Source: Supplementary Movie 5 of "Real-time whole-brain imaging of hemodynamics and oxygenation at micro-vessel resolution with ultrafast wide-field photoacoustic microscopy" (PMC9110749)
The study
The authors build a fast photoacoustic microscope, which detects ultrasound produced when haemoglobin absorbs laser pulses, and use it to film blood vessels over the cortex of living mice during physiological challenges.

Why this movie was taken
It is the close-up from the sodium nitroprusside (SNP) experiment; SNP is a drug used clinically against high blood pressure. An isoflurane-anaesthetised C57BL/6 mouse with a cranial window was imaged for about 5 min as baseline, then SNP was infused through a femoral vein catheter over 40 s. Left: label-free photoacoustic image of the vasculature at 532 nm (grey). Right: same field, coloured by oxygen saturation of haemoglobin (sO2), computed from 532 and 558 nm excitation; no colour bar is shown. Images are computationally aligned and upsampled. Printed labels run from "Baseline: 0.1 min" to "After SNP injection: 29.7 min"; whether the clock restarts at injection is unsure. Scale bar 100 µm.

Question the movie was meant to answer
Do the diameter and oxygen saturation of individual cortical vessels change after SNP, in which vessels, and over what time?

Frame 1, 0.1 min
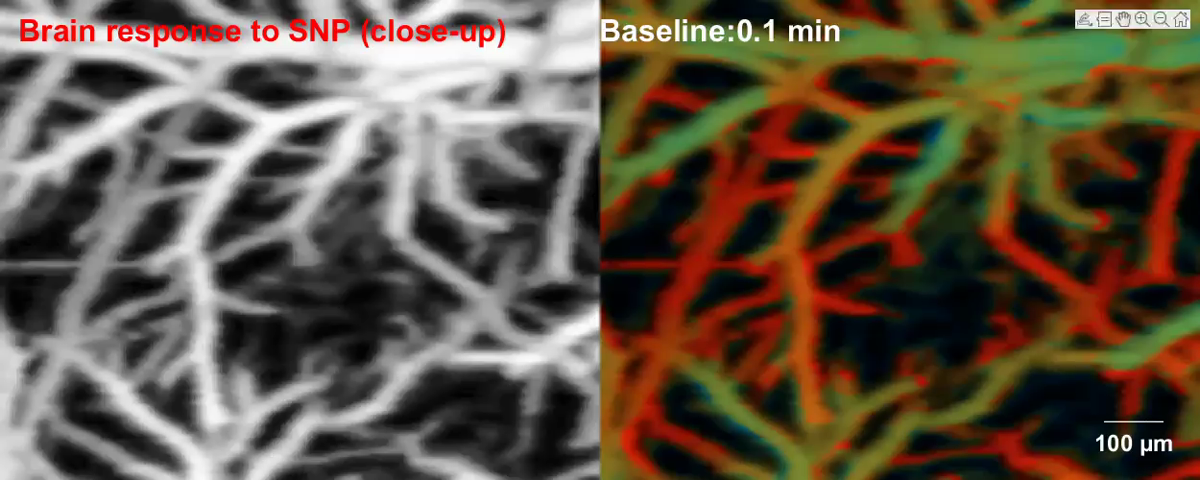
The system is the blood supply of the mouse cortex, outlined by the haemoglobin in its red cells. Pial arterioles carry oxygenated blood across the brain surface and dive inward to feed capillaries. Neurons and glia take up the oxygen there, and venules return the blood to surface veins. Arteriolar smooth muscle sets the resistance, while venous saturation reflects the balance between oxygen delivery and consumption.

SNP releases nitric oxide, which is known to raise cGMP in smooth muscle and relax it. Because it also lowers systemic blood pressure, the experiment sets direct dilation of brain vessels against a falling driving pressure, so neither flow nor saturation is easy to predict.

At 0.1 min the drug has not been given, and the bed is well filled, with vessels at clearly different saturations. Branches converge on a broad trunk along one edge of the field, probably a large vein. In the same study's hypoxia movie, vessels shift to the trunk's end of a similar scale when the animal breathes 3% oxygen, so that end very probably means low saturation. A long oblique vessel reading near the opposite end is probably an arteriole. Isoflurane itself dilates cerebral vessels, so this baseline may already be partly relaxed. One frame cannot show whether it is stable.

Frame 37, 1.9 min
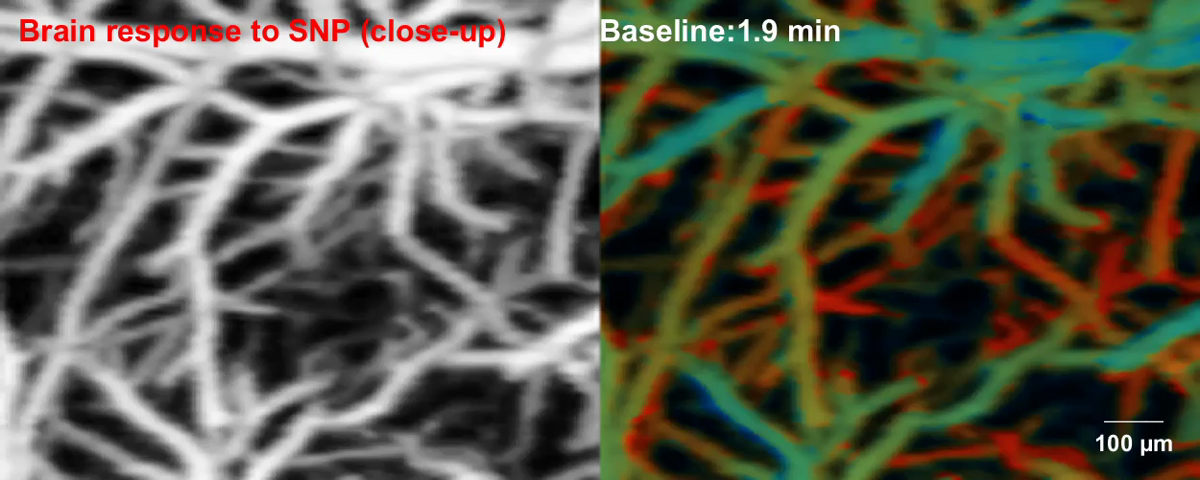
The cortical circulation is not steady even before SNP. The vein trunk, its branches and the oblique vessel all shift toward low saturation by 1.3 min, swing partly back at 1.6 min, then go further by 1.9 min, while the ranking among vessels largely persists. Because probable arteriole and veins move together, a cause upstream of the cortex, such as slow changes in breathing or arterial oxygen under isoflurane, fits better than local extraction; drift in the relative energy of the two wavelengths could also do it.

The oblique vessel appears to narrow by about a tenth within the first minute, and stays narrow while sO2 swings back, whereas the large veins keep their calibre. Arteriolar smooth muscle gaining tone could do this. However, the vessel brightens by roughly a fifth to a quarter as it narrows, whereas a constricting vessel holds fewer red cells and should not gain signal. A local change of focal depth is therefore at least as likely, and the narrowing is weak evidence that the vessel is an arteriole.

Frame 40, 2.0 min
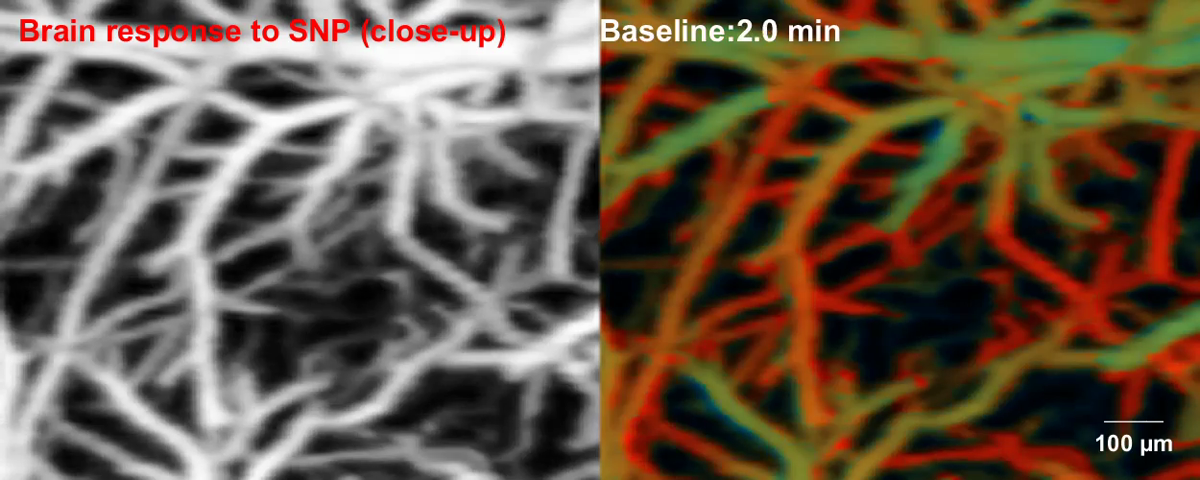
Apparent saturation rises across the whole bed within about six seconds, still before SNP, assuming the trunk's end of the scale is low. The vein trunk, its branches, the oblique vessel and the fine vessels all shift away from that end together, and their ranking holds. No vessel visibly changes calibre, and the oblique vessel stays narrow, so arteriolar tone did not cause the swing.

Blood crosses the mouse cortex in roughly a second, so a change in arterial oxygen, for instance after a deeper breath, could reach the veins this fast. But well-saturated arterial blood has little room to rise, so a step this similar across vessels fits a shift in relative pulse energy at the two wavelengths at least as well. The earlier preference for a cause in breathing or arterial oxygen was therefore too strong. After SNP, differences between vessels, or changes outlasting these swings, will be the more trustworthy sign of altered oxygen delivery.

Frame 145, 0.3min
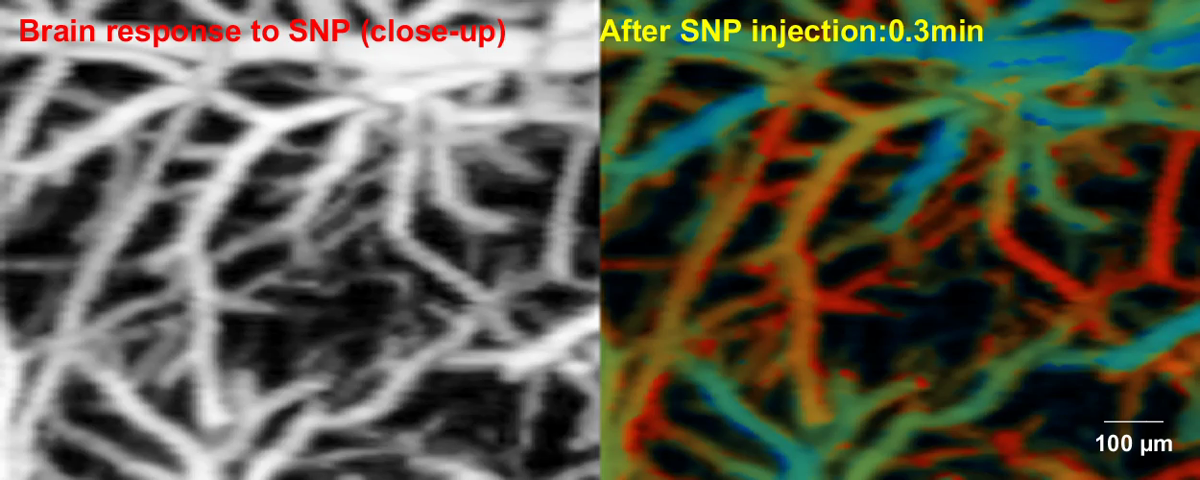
Within about 20 s of SNP, the veins lose oxygen while the probable arterioles hold theirs. The bed stays within its earlier swings through the rest of baseline and the first 0.2 min after injection. By 0.3 min the vein trunk, its short tributaries and the branching vessels at the opposite edge have moved past that range, yet the oblique vessel and the curved vessel beside it remain within theirs. Shared drift between wavelengths or falling arterial oxygen should have shifted both groups. The curved vessel's failure to follow the veins suggests that it too is an arteriole.

The oblique vessel begins to widen, by about 5%, at the same time, and other vessels by 2 to 5%, close to what can be resolved. If arterioles are relaxing while their veins desaturate, wider vessels are not bringing more flow. SNP has probably lowered systemic pressure enough to slow cortical flow, leaving tissue longer to extract oxygen. Flow and pressure are not measured here. Whether this lasts will test the explanation.

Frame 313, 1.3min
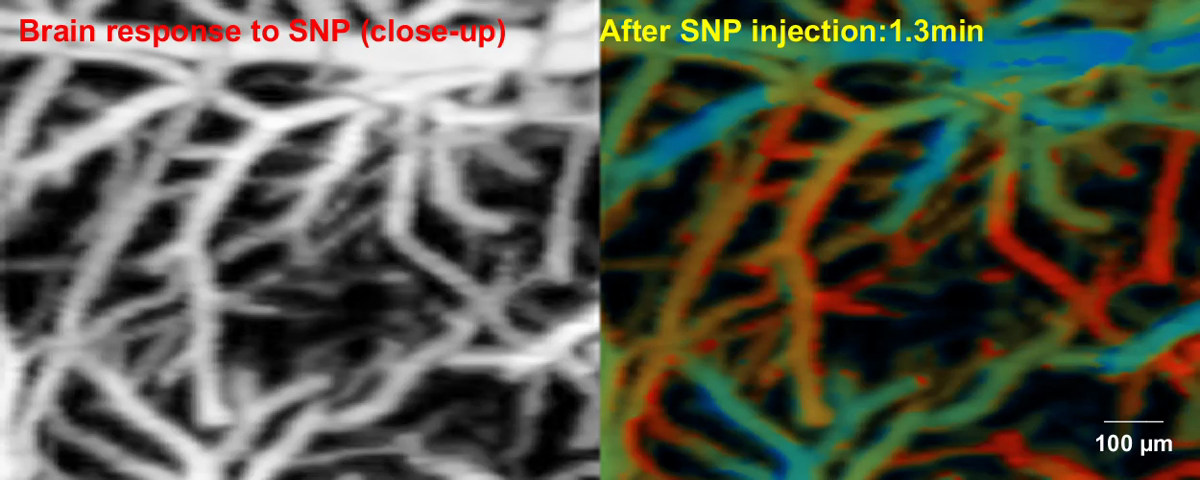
The cortical veins stay desaturated while the probable arterioles keep their oxygen, so the early venous fall is a lasting response and not one of the baseline swings. Trunk, tributaries and the veins opposite wander, easing toward baseline at 0.6 to 1.0 min, but mostly read below anything seen before SNP and are low again by 1.3. The oblique and curved vessels meanwhile read as high as at baseline. A widening gap between arterioles and veins means that tissue is taking more oxygen from each volume of blood, as expected if pressure and flow have fallen. In anaesthetised piglets, cerebral venous saturation likewise drops once arterial pressure falls below the autoregulatory limit [PMC5283654].

Vessels also relax modestly. The oblique and curved vessels, and two highly oxygenated vessels across the central gap, widen by about 4 to 10%, and surface veins by about 3 to 8%. Blur alone should not widen vessels of this size so much. Nitric oxide is known to relax smooth muscle through cGMP, and autoregulation against low pressure would add to it. Fine vessels near the lower crossing dim by about a fifth while veins keep their brightness, so fewer red cells may be filling the capillaries; a focus change could contribute.

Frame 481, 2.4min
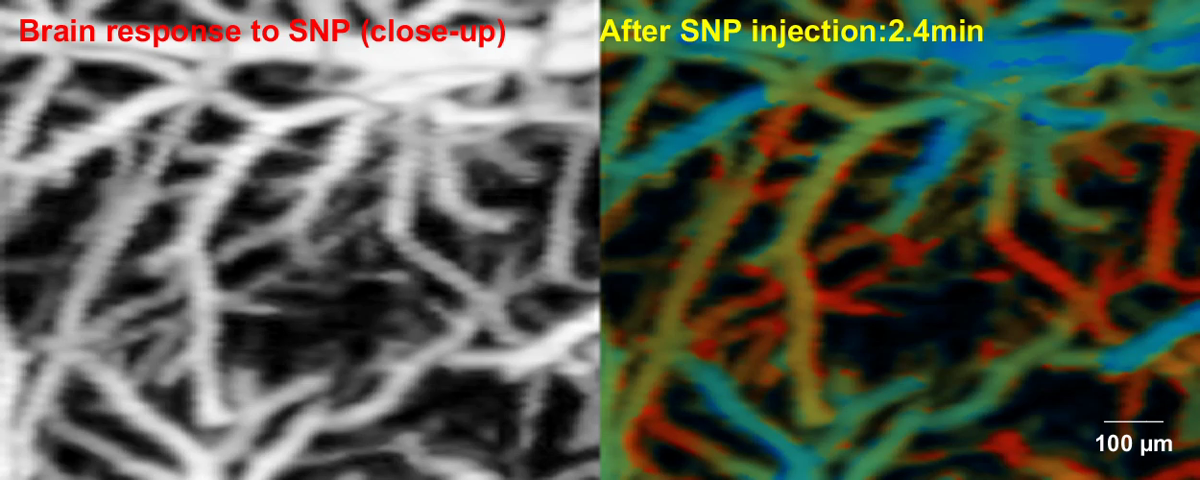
The oxygen shortfall deepens and now reaches the arteriolar side. Veins sink to the very bottom of the scale at about 1.5 to 1.9 min, recover part of the way at 2.2, still at or below the edge of their baseline range, and fall again by 2.4. The oblique and curved vessels, unaffected earlier, dip with them from about 1.5 min, although much less. Increased extraction alone would spare arterioles, so arterial oxygen has probably begun to fall too, or blood is moving so slowly that it loses oxygen before the capillaries. Nitroprusside is known to worsen oxygenation in the lung by blocking hypoxic pulmonary vasoconstriction [PMC13494080]; neither breathing nor arterial oxygen is recorded here.

At 1.9 min a change stops at straight edges cutting across vessels. Strips imaged at different moments would do this even if the change in the blood were real, so the edges do not show that the swings are artefact.

The vessels stay slightly wide: parts of the oblique vessel and the well-oxygenated vessels across the gap by about 6 to 10%, veins by about 2 to 8%. Dilation continues without restoring oxygen.

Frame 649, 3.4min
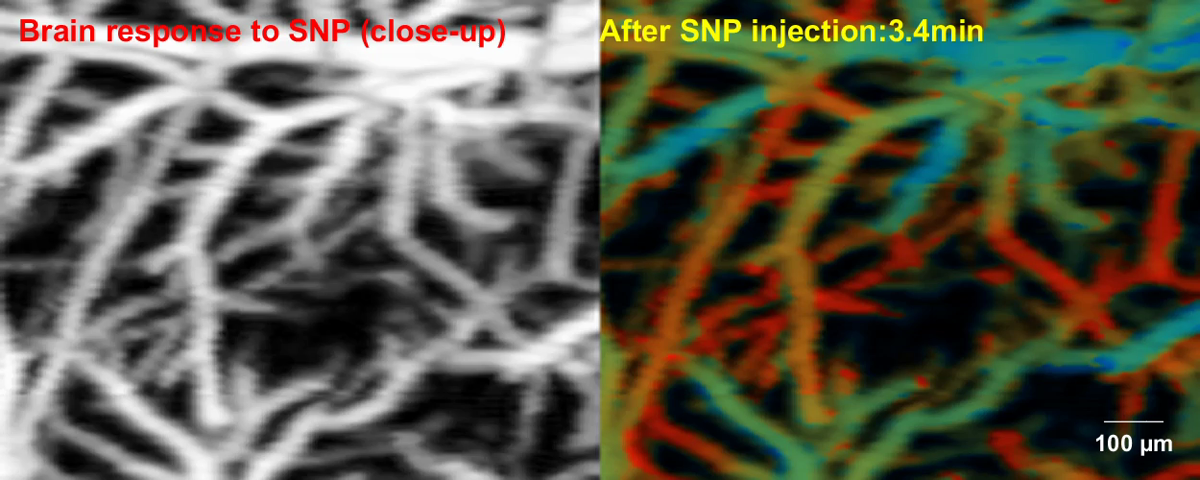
The cortex reaches its lowest oxygenation. At about 2.5 to 2.7, 2.9 and 3.1 to 3.2 min, the probable arterioles fall far below their baseline range, to where tributary veins stood before the drug, and most veins sit at the bottom of the scale. Brief rises near 2.8 and 3.0 min restore much of the arteriolar reading but leave the veins low. Arterial oxygen has therefore probably dropped on top of slow flow, in repeated dips that could follow irregular breathing; pulse-energy drift may add to the swings but would not keep veins below baseline for minutes.

From about 3.3 min the arterioles return to baseline values while the trunk and tributaries stay below theirs. Arterial supply thus recovers first, and tissue still extracts heavily from the blood it receives, as if flow were not yet restored.

Tone shows no clear recovery. The oblique vessel's middle and the well-oxygenated vessels across the gap remain about 6 to 10% wide, while the veins and the oblique vessel's lower part come within a few per cent of baseline. Local brightness changes leave focus as a partial cause.

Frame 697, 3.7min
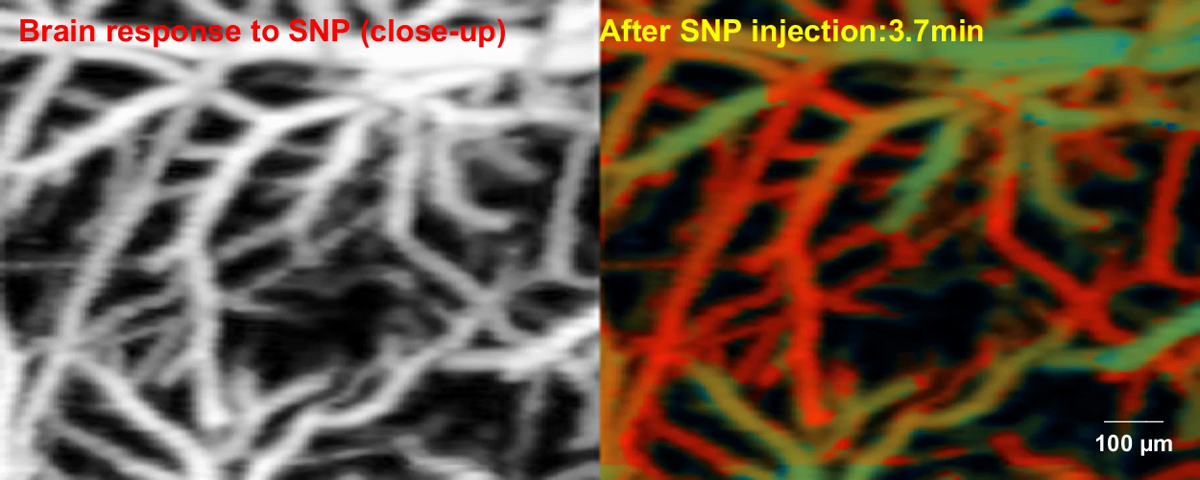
The cortical veins regain their oxygen, ending more than three minutes of desaturation. The trunk and its tributaries climb slowly from 3.4 min and then rise within about five seconds at 3.7, back into their pre-drug range. The oblique and curved vessels recovered about 25 s earlier and rise only a little further now. Venous recovery after arteriolar recovery is what returning flow should produce, because tissue then takes a smaller share from each volume of blood. This fits systemic pressure recovering as SNP is cleared, though pressure is not measured.

The final jump is abrupt and includes the arterioles, as at 2.0 min before the drug, so a shared swing in arterial oxygen or relative pulse energy probably sharpens it. The preceding minutes of low venous readings are not explained that way.

The oblique vessel's middle and the well-oxygenated vessels across the central gap are still about 6 to 9% wide, while most veins are within about 3% of baseline. Relaxed arterioles meeting recovering pressure could help the flow return.

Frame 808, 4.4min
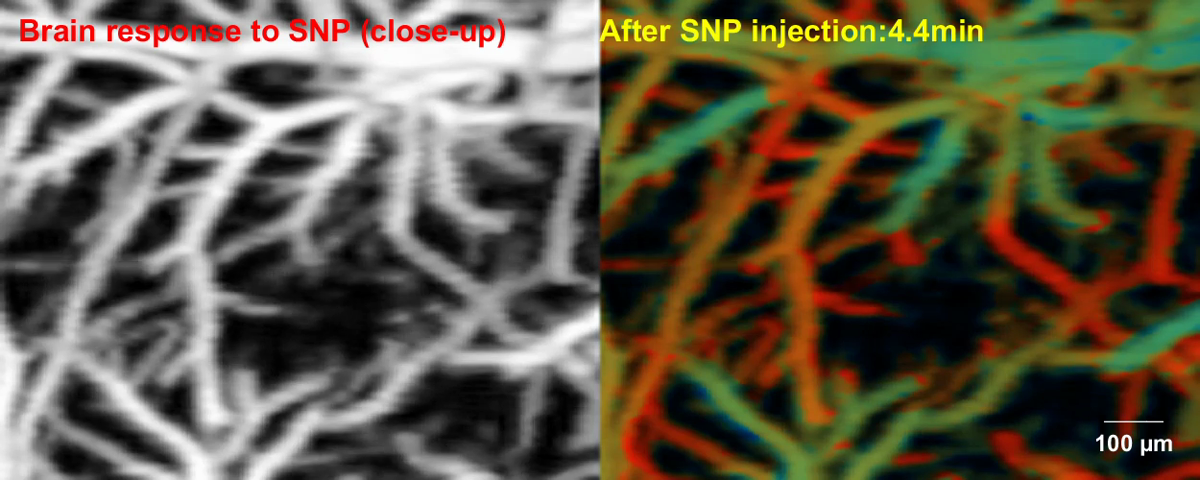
Cortical oxygenation holds its recovery. After the rise at 3.7 min the veins dip at 3.8, partly recover by 4.0 and decline a little to 4.4, but these swings remain inside the pre-drug range, well above the levels of the preceding minutes. The probable arterioles move with them. Tissue extraction has therefore returned close to baseline, with the usual shared swings superimposed.

The vessels are losing their extra width: by about 4.3 min the oblique vessel, curved vessel and surface veins are back to baseline calibre, although one well-oxygenated vessel across the gap still looks wide. This fits the short action of nitric oxide, as cGMP is broken down and smooth muscle contracts again.

The finest vessels do not recover. Those in the central gap keep fading, to about four-fifths of their baseline signal, while larger vessels stay bright. Fewer red cells may be passing through these capillaries, or the fine vessels may lie slightly out of focus.

Several fine side branches read as more oxygenated than the curved vessel they meet. Thin vessels may be overestimated, so this does not decide whether it is arteriole or vein; its stable reading during the early venous fall favours an arteriole.

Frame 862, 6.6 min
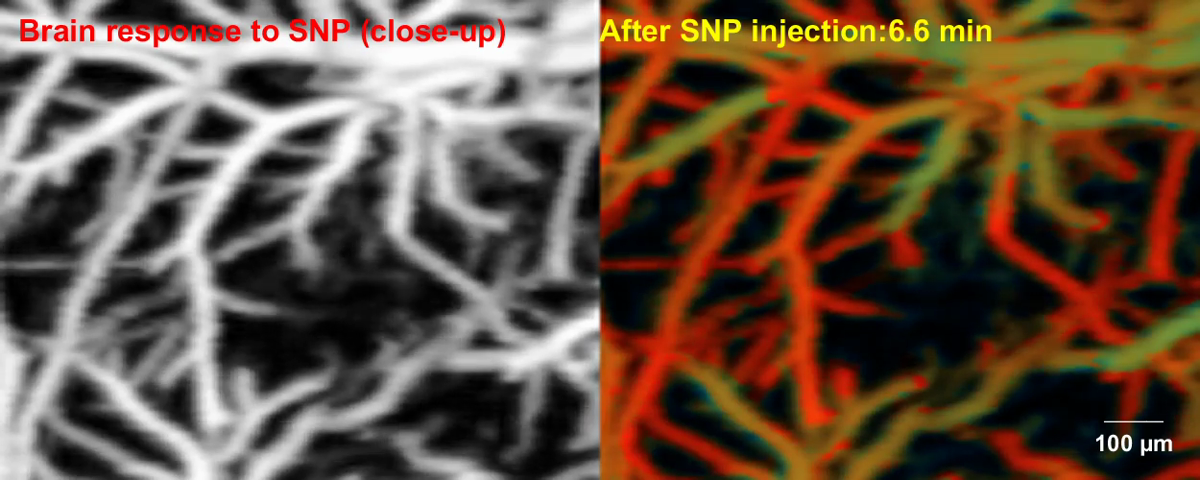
The finest cortical vessels lose more signal while the larger ones keep theirs. In the central gap and around the lower crossing, signal is about two-thirds of baseline by 4.7 min and stays there. The fading began soon after SNP, outlasts the drop in oxygenation, and spares trunk, tributaries and oblique vessel, so reduced red-cell filling of capillaries is plausible, for instance through a slow return of perfusion pressure or raised pericyte tone. A small focus change would also affect faint vessels most, and cannot be excluded.

Saturation in the larger vessels swings within or slightly above its baseline range, rising from 4.4 to 4.8 min, slipping by about 5.9 and reaching a high at 6.6. Veins and the oblique vessel shift together at steady calibre. Restored flow would raise mainly the veins, so shared arterial oxygen or pulse-energy drift still fits best.

The curved vessel reads below several side branches even as all rise; bias in thin vessels is the simplest reason. Oxygen supply to the large vessels has recovered, but capillary supply may not have.

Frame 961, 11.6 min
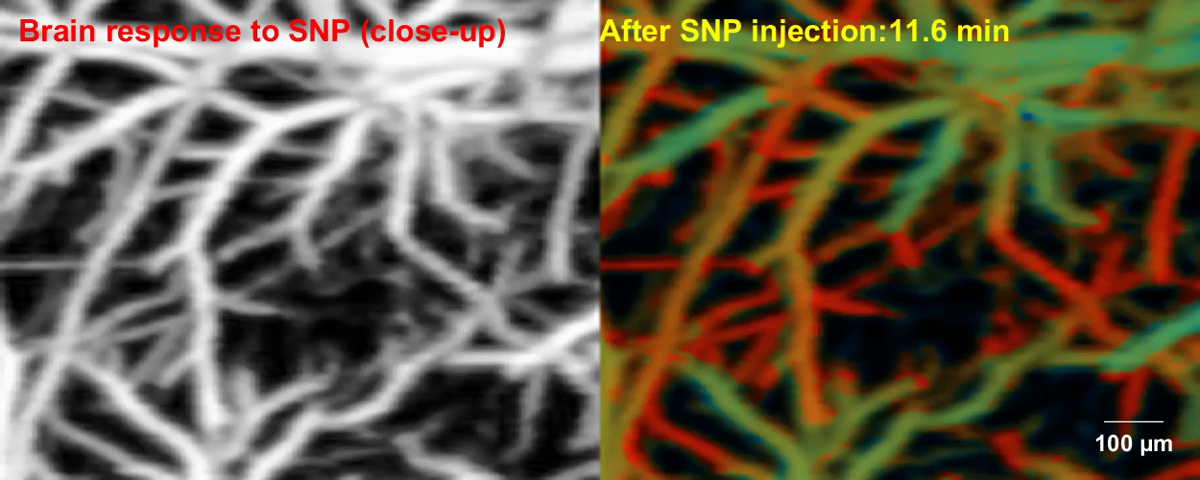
The fine cortical vessels start to refill. Those in the central gap, beside the short tributary and near the lower crossing stay at about two-thirds of baseline signal until roughly 9 min and then brighten, so their fading was reversible and not capillary loss. The recovery is gradual and largely independent of the large vessels, which fits red cells returning to under-filled capillaries; a slow return of focus would look similar.

The larger vessels keep swinging in saturation. Apparent saturation falls by 8.3 min, partly recovers by about 10 min, then is lowest at 11.6, still within its baseline range. The trunk, tributaries, curved vessel and oblique vessel all move, while many fine branches stay near the top of the scale, where a shared change could be hidden. Averaged over these minutes the veins read a little higher than before SNP, and so do the probable arterioles, so a shared offset is likelier than extra flow.

No major vessel clearly changes calibre, so renewed SNP dilation is not evident. The curved vessel follows every shared swing, which cannot identify it as a vein.

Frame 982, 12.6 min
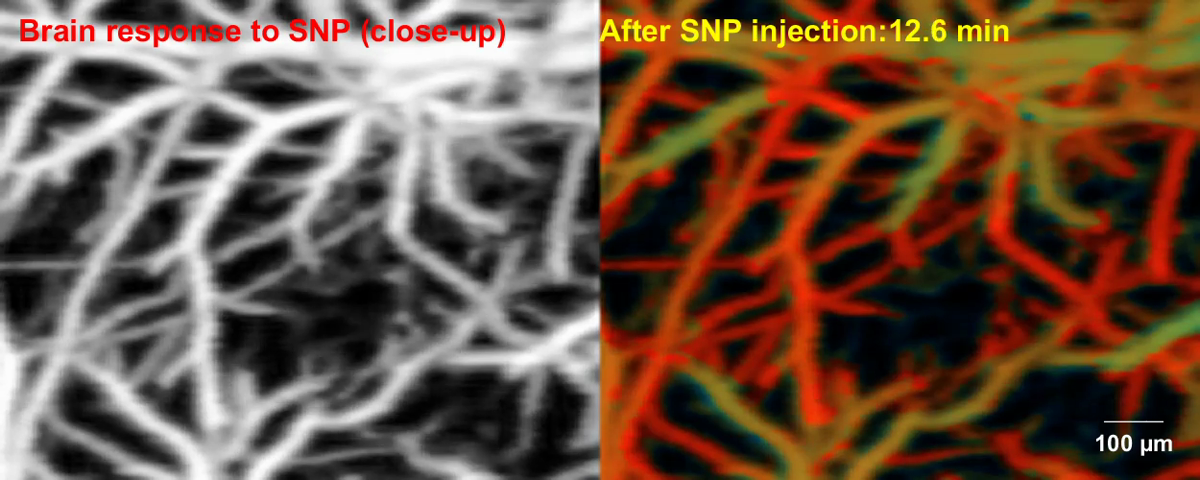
The venous desaturation at 11.6 min does not last, so I gave it too much weight as a possible sign of slower flow. If the trunk's end of the sO2 scale is low, apparent saturation rises by 11.8 min, slips back at 12.3, then climbs to its highest of this interval at 12.6. The trunk, its tributaries, and the curved and oblique vessels move together with their ranking intact, and none visibly changes calibre. Arteriolar tone therefore seems steady; shared arterial changes or pulse-energy drift still explain these reversals better than SNP.

The short tributary stays among the least oxygenated vessels, yet the thin branches at its tip read near the top, with an abrupt change where they meet. Blood entering a vein should mix to an average of its inputs. Either unseen, poorly oxygenated venules join from below, those branches merely cross it, or the calculation overestimates saturation in thin vessels. Contrasts between fine and large vessels are thus uncertain evidence of oxygen extraction.

